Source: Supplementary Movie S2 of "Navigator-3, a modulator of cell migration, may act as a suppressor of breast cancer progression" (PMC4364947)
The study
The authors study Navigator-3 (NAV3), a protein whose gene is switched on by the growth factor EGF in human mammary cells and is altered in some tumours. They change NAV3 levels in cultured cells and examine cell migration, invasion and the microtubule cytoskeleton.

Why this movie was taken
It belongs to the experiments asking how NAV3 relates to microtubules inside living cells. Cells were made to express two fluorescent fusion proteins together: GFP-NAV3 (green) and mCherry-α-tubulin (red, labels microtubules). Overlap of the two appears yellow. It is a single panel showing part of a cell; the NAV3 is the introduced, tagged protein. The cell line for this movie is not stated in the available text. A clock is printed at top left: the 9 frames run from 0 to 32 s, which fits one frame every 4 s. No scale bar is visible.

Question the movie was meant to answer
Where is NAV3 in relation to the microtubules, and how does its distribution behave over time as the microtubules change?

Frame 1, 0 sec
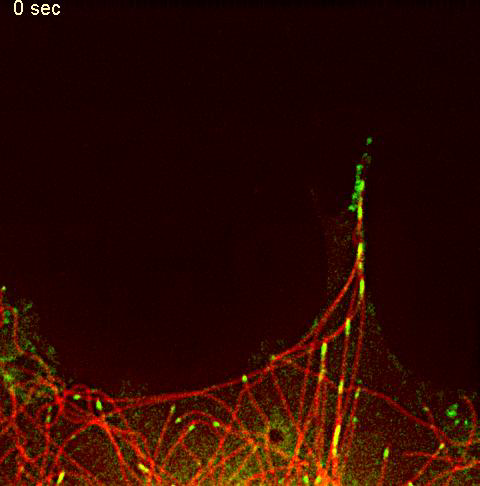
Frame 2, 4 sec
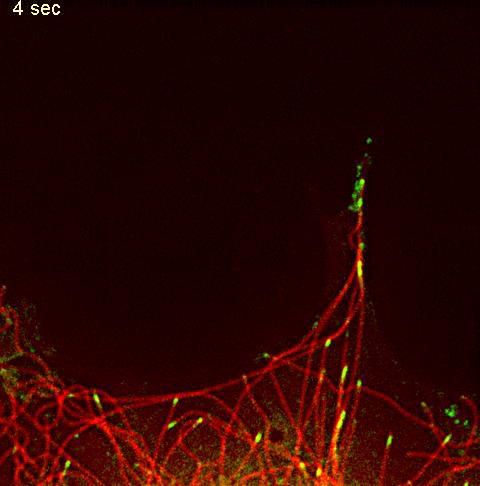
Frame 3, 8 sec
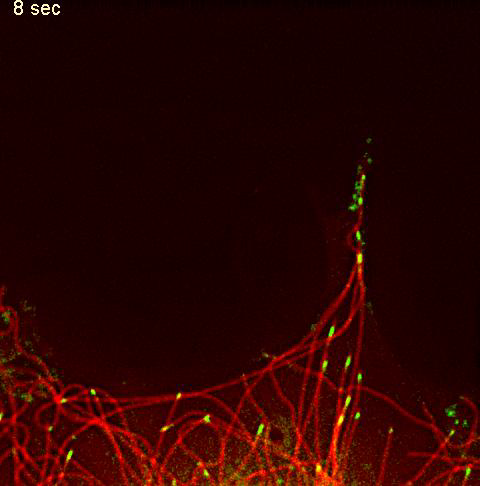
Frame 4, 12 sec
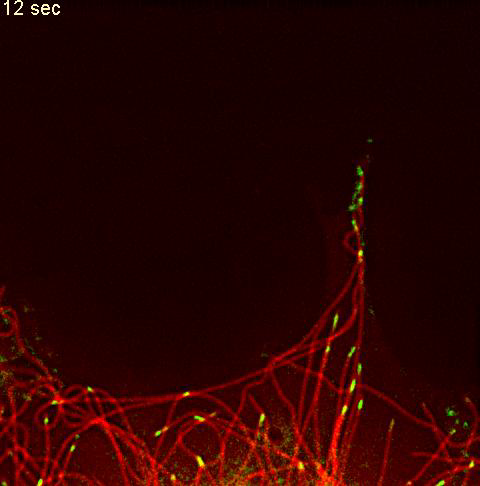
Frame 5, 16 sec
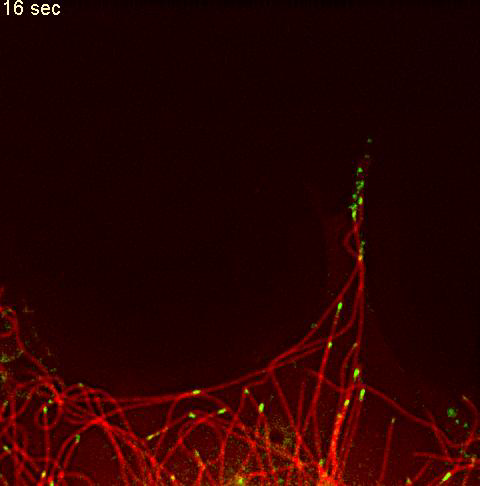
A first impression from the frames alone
A stationary NAV3 pool at the protrusion tip, into which growing microtubule ends run. Seen: a row of NAV3 spots stays in place for 32 s, and some lie past the end of the tubulin. NAV3-capped ends grow up to or among them at 20 s and 28-32 s, and one arriving shaft is later lost. Inference: this pool does not depend on a growing end. It could be NAV3 on membrane, actin or adhesions that receives or stops microtubules, NAV3 left by earlier ends, or overexpression aggregates. A second NAV3 state at the leading tip could matter for migration.

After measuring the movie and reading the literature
NAV3 spots stay put at a protrusion tip
In one filmed cell, several spots of tagged NAV3 at the tip of a thin protrusion stay in place for most of half a minute while NAV3-capped microtubule ends move in and out among them, but what holds the spots and whether they act on microtubules was not tested.

What this movie cannot tell comes first. There is no actin, membrane or adhesion marker, no bleaching and no microtubule removal, and it is one overexpressing cell. The cause of what follows is therefore inferred.

The paper shows this movie as proof that NAV3 rides growing microtubule ends. The first reader noticed NAV3 at the tip of the long protrusion that rides nothing. That is real. With drift of at most 0.3 px, six tip spots recur at fixed places in 5 to 9 of 9 frames, and three spots in a second cluster at the right-hand cell edge in 7 to 9. At 16 s, 10 of 15 tip peaks still have a peak at the same place, against 21 of 120 in a shifted control that allows for crowding, and 0 of 29 for moving comets in the bundle below.

Do the spots need a microtubule? One spot lies past all visible tubulin in every frame. One shaft beside the upper spots withdrew between 12 and 16 s; at (185,361) red dropped from 84 to 51 while green stayed at 76-87. But a neighbour, (170,359), first appears at 12 s, just as a capped end reaches it. At least that spot may be something an end left behind. So independence from a growing end is shown for one spot through one event, and not for the pool.

Do the spots stop or receive microtubules? Two capped ends arrive. One merges with the spots, and a shaft is missing 12 s later; the other grows past a spot. Two events in a channel too narrow for ends to go elsewhere show no capture.

Anchoring at the actin- or membrane-rich edge is the best guess (about 50%). Tagged NAV3 has been seen with actin filaments at the edge of glioblastoma cells, and a review places Nav3 in lamellipodia and filopodia. Residue from earlier ends (25%) and aggregates of overexpressed protein (20%) stay open. Brightness cannot decide: the green is clipped and fades to 14%, and the farthest spot fades even more.

The source paper prints the edge signal without describing it: Fig S5, Fig S7B, and a review-file image with bright protrusion tips. Its other movies show no NAV3.

Verdict: a true, modest observation. What is left as new is a live record, in one cell, of edge spots holding position while ends come and go. Bleaching the spots, removing microtubules and adding an actin marker at near-natural expression would decide it.

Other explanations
1. NAV3 left behind by earlier ends, or sitting on short or dim microtubules (about 25%). For: (170,359) appears and stays where a capped end had just been; comets already fill the tip in frame 1. Against: the main spot of the right cluster is not touched by any visible shaft in 32 s; the far spot has no visible tubulin.
2. Overexpression aggregates or vesicle-bound GFP (about 20%). For: transfected protein, irregular immobile spots, large bright NAV3 bodies near the nucleus in 1 of 2 cells in Fig S4; persistent interior signal also exists in this movie, though in crowded background. Against: the clearest isolated fixed spots are at edges.
3. Drift, repeated frames, codec or colour-bleed artefact (about 5%). For: blocky chroma and green bleeding into red, so yellow at a spot is not proof of tubulin. Against: drift <=0.3 px, every frame differs from the last, comets move beside the spots.

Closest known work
Nearest opened: PMC11669409: EGFP-NAV3 on plus ends and with actin filaments at the cell periphery of U251 cells by TIRF. Same: a second, peripheral location of NAV3. Left as new: two-colour time series showing that spots at the edge keep position while ends come and go, in 1 cell.
PMC9877351 (review, opened): Nav3 in lamellipodia and filopodia, CDC42-dependent; GFP-Nav2 in F-actin-rich areas of COS-7; GFP-Nav1 away from plus ends recovers slowly after bleaching; Nav1 crosslinks microtubules and F-actin. Primary papers not opened. Same: slow or edge-located Navigator; differs: other family members or no such time series in the summary.
PMC11231287 (opened): GFP-NAV3 granules towards + ends in fixed COS-7; no time.
PMC11617872 (abstract only): APC/KIF2A clusters at cell edge; different protein.
PMC4364947 (source, opened).

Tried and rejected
Drift and repeated frames as the cause of stationarity: rejected. Chance overlap in a crowded tip: rejected by the shifted control, 10/15 against 21/120 at 16 s. Retention from brightness: dropped; green is clipped and bleaches, and the right cluster decays almost like the cytosol. The claim that all spots are independent of ends: narrowed, because (170,359) appears with an arriving end. Spots as a barrier: not supported, comet 2 passes. Same field as Fig S7B: rejected by eye. Repeat in movies S1, S3: not possible.

